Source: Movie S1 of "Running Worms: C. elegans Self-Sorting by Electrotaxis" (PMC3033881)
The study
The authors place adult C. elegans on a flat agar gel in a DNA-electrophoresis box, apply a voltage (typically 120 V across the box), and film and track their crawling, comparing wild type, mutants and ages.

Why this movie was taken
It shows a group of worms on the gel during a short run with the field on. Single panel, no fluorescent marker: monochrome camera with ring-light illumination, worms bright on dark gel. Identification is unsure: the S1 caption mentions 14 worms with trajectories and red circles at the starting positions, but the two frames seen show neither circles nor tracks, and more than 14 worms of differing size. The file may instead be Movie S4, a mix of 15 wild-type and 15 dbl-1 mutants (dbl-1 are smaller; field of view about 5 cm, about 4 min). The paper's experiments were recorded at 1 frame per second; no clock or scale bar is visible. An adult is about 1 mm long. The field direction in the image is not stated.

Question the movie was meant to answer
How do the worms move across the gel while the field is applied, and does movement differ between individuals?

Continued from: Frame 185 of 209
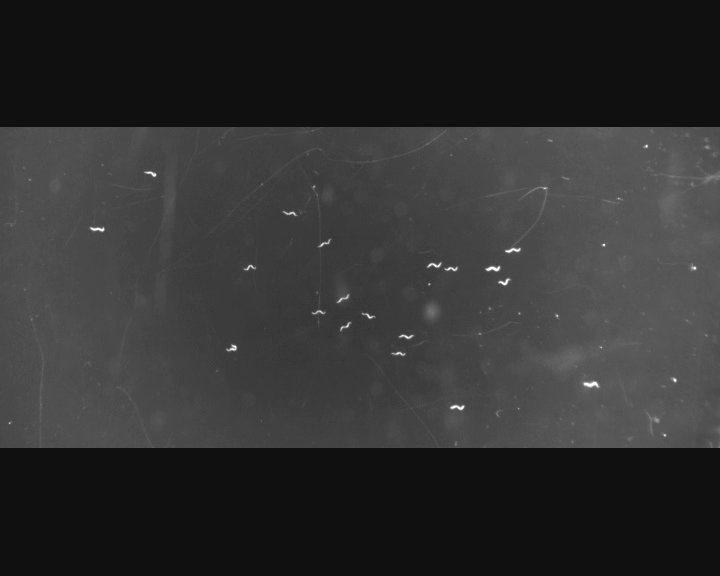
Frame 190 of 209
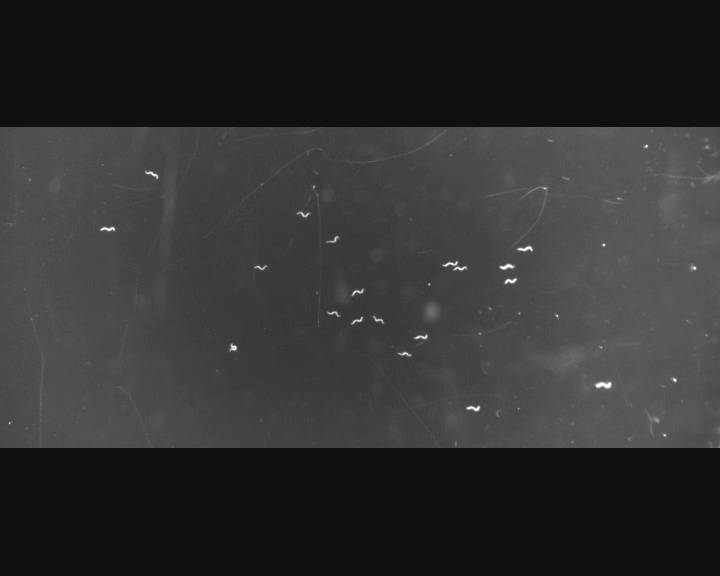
Differences in propulsion bring another fast worm up to a slower one, ahead of the central group. The follower gains about a body length and the leader roughly half, until the follower's front end lies beside the leader's rear, possibly touching it. Each keeps an even pace, so neither visibly reacts to the approach.

Steering stays individual too. The two central worms keep slanting to one side while the worm ahead slants to the other, and their paths follow those slants. These are probably maintained headings rather than wave phases.

The former front leader opens its lopsided V into a compact wave along the common axis but gains only about half a length, and the worm behind draws nearly level. Its limit is again the slow pace of its waves, not heading. The isolated worm's hook straightens into an oblique posture with almost no advance, so its head bends still do not lead to effective travel. The looped worm draws its free end into a tighter coil: its muscles work, without propulsion.

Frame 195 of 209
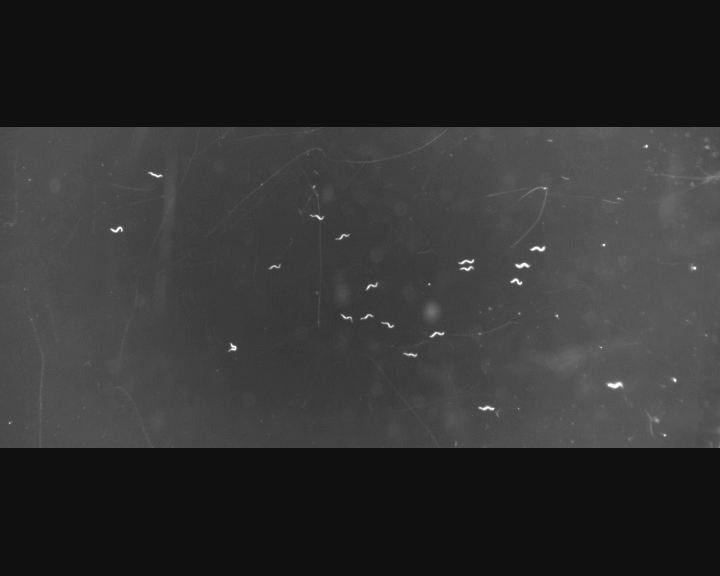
Propulsion now decides two passing encounters at once. Ahead of the central group, the faster worm gains about a body length while the slower one manages under half. They change from front-beside-rear to lying level, on separate, nearly parallel tracks. Each holds an even pace through the close approach, so possible contact neither stops the follower nor hurries the leader. Their bends briefly match, but their unequal progress argues against coupled undulation. A slight widening between the tracks may be mechanical or a small steering response.

The former front leader is overtaken again: the worm that had drawn level gains a length and pulls past it. The slower animal gathers into a steep arch, then reopens, gaining under half a length. Its bends still pass back along its own track, so slow propagation rather than slip probably explains the poor gain.

The isolated worm flattens toward the common axis yet gains only about a quarter length. The looped worm's free end loosens slightly without travel, so its muscles remain active.

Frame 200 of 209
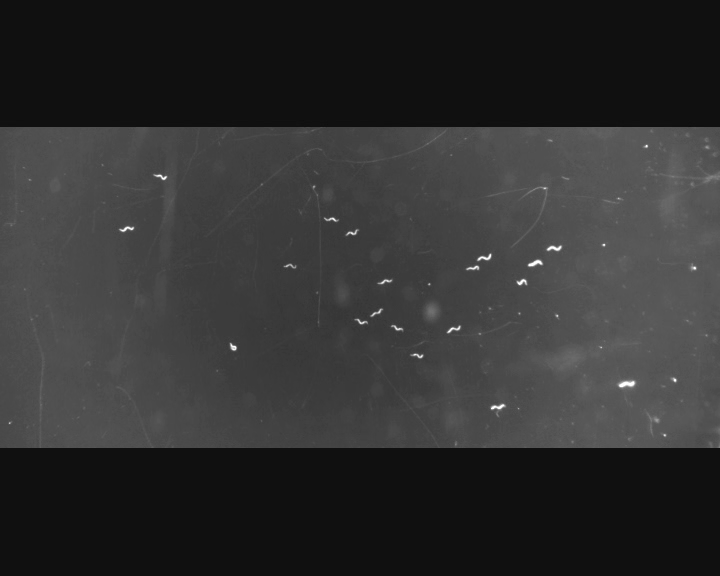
Unequal thrust finishes the pass ahead of the central group. The faster worm gains about a body length and has almost cleared its neighbour, which gains under half. The gap keeps widening because the faster worm slants steadily away while the slower holds a flatter course. A mechanical push now seems unlikely. Several worms with no such neighbour slant the same way, so this is probably its own angle to the field, though contact-evoked steering remains possible.

In the central chain, one follower gains nearly a length and shortens the distance to the worm ahead, but the two slant to opposite sides, so their paths diverge. Steering and speed thus appear to vary separately.

The former front leader passes through a W-like posture into a compact arch, gaining only about a third of a length as the worms beside it pull farther ahead. The isolated worm tilts off-axis again and gains about as little. The looped worm draws in its free end without travelling, again showing bending without propulsion.

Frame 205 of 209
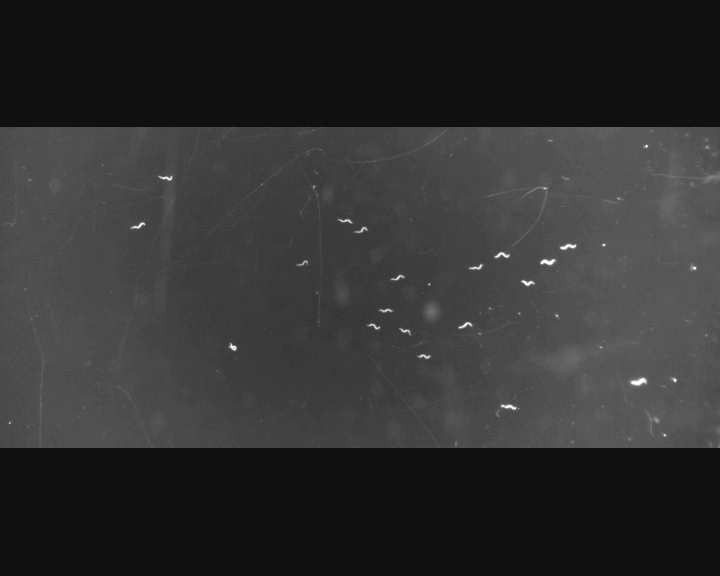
Steering angles now bring the once-crosswise worm up on a slower crawler, on the sparse side of the central group. The once-crosswise worm, now one of the quicker animals, gains nearly a body length and its neighbour roughly two-thirds, while their paths lean toward each other, so the gap between their tracks narrows. Neither turns away or stops. In the central chain the opposite happens: the rear worm again outpaces the one ahead, but their paths diverge. The steeply slanted worm flattens, yet still leans to its own side, so part of that steepness was wave phase.

The worm that passed its neighbour pulls clear, gaining over a body length while the slower one makes about a quarter. Its path now leans only slightly, so its earlier slant was not a fixed angle; a temporary steering shift near the neighbour remains possible.

The former front leader opens its compact arch into a shallower wave and gains about half a length. The isolated worm levels toward the common axis but gains only a third, and the looped worm stays coiled without travel.

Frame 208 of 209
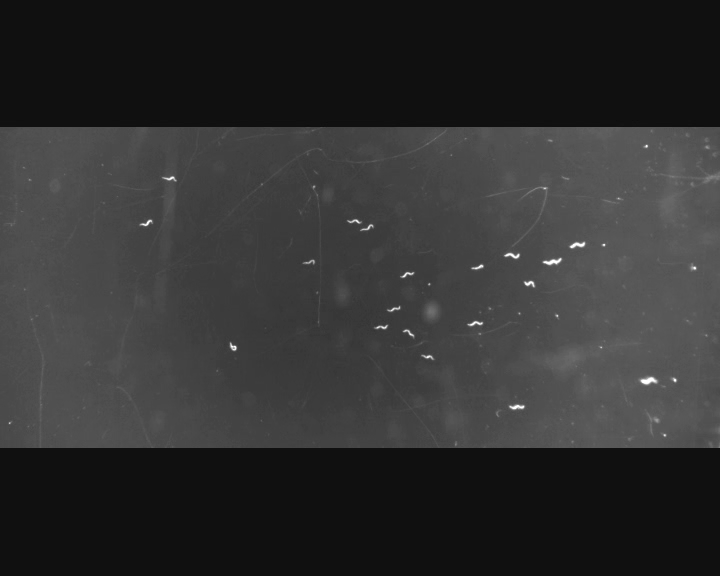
As the run ends, the free worms are still driving forward along the shared heading without a visible reversal, so steering and speed still vary separately. In this shorter interval, the fastest gain about two-thirds of a body length and the slowest about a tenth.

On the sparse side, the follower outpaces its neighbour and their tracks keep converging, until its front end lies close beside the neighbour's rear. Neither stops or turns away. The slow worm ahead of the central group flattens its bends and hardly advances, suggesting weak waves. By contrast, the former front leader, deeply bent, gathers into a compact S and also barely moves. It had kept to its own track until now, so its waves probably stall or pass slowly rather than slip. Low progress may therefore have more than one cause.

The steeply slanted central worm steepens again, consistent with wave phase over a lasting tilt. The isolated worm stays slow, and the looped worm shifts its free end without travelling. Genotype or age cannot be assigned to these differences.

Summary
C. elegans crawls by passing dorsoventral muscle waves along a pressurised body. Sensory input probably biases these motor circuits, steering the worms toward the negative pole as known from other work, though the field direction is not shown here. The worms appear only from frame 101, after a title card. From then to 208, 17 of the 18 worms first present, and one newcomer, came to share a heading, often at individual angles to it. Several entered off-axis and corrected by bending. The crosswise worm slid about a third of a body length along its own axis (110–115), then led off with the other end, so it probably backed and then turned; it was aligned by 128 and crawling by 135. No other reversal was seen. A folded worm regained forward waves by 135, but stayed slow and angled off-axis again from 145. A coiled worm was motionless, even when crossed by a crawler (131–143), until about 167; then its free end bent repeatedly without travel. Unequal speed produced repeated overtaking (most at 175–200). Over the whole span, the fastest worm covered roughly 23 body lengths, the isolated worm about five and the coiled worm none. The span holds 65 distinct images, so at the presumed 1 per second it lasted just over a minute.

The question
Partly answered. Frames 101, 135, 160, 185 and 208 together show a population moving by undulation toward the same side, and the corrections at 108, 116–135 suggest active steering rather than drag alone. Attributing that heading to the field is inference, because this movie has no field-off control, polarity marking or field reversal; in the companion field-reversal movie, one worm coils and then crawls back the way it came. Individual differences are clear: adjacent worms differed about twofold at 121–135, slower worms were passed at 175–200, and one remained coiled. Free worms kept to their own wavy tracks, with bends about half a body length apart, so speed differences probably come mainly from wave frequency (about 0.25 waves per image in the slowest, 0.6 in the fastest) rather than slip. Longer worms tended to be faster (rank correlation about 0.6), with wide scatter, although bright lighting makes some slower worms look bulkier. Ages and strains are not given, so the cause is not shown.

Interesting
1. The once-crosswise worm kept speeding up after aligning: about one body length over frames 101–135, then roughly three (to 160), four (to 185) and more than four (to 208). Alignment may release faster waves, or it may simply be recovering from transfer. I am confident of the acceleration, not its cause. Rotating the field mid-run while measuring wave frequency would test this.

2. The coiled worm lay still, was crossed, and began moving its free end only some 24 frames after the crawler left, without travelling. Spontaneous arousal, delayed recovery or the earlier contact could explain the start; unbalanced dorsal and ventral drive, injury or adhesion to the gel could explain the failure to travel. The late start is certain, its cause unknown. Freeing such worms, touching them and imaging muscle calcium with the field on and off could separate these.

3. Close approach and crossing provoked no visible reversal in free crawlers, although in other work touch to the head elicits backing (PMC3614513). The field may suppress touch escape, or worm contact may be too weak. Confidence is low, since brief reactions could fall between images. Calibrated touch with the field on and off, including touch-insensitive mec-4 mutants, would test it.

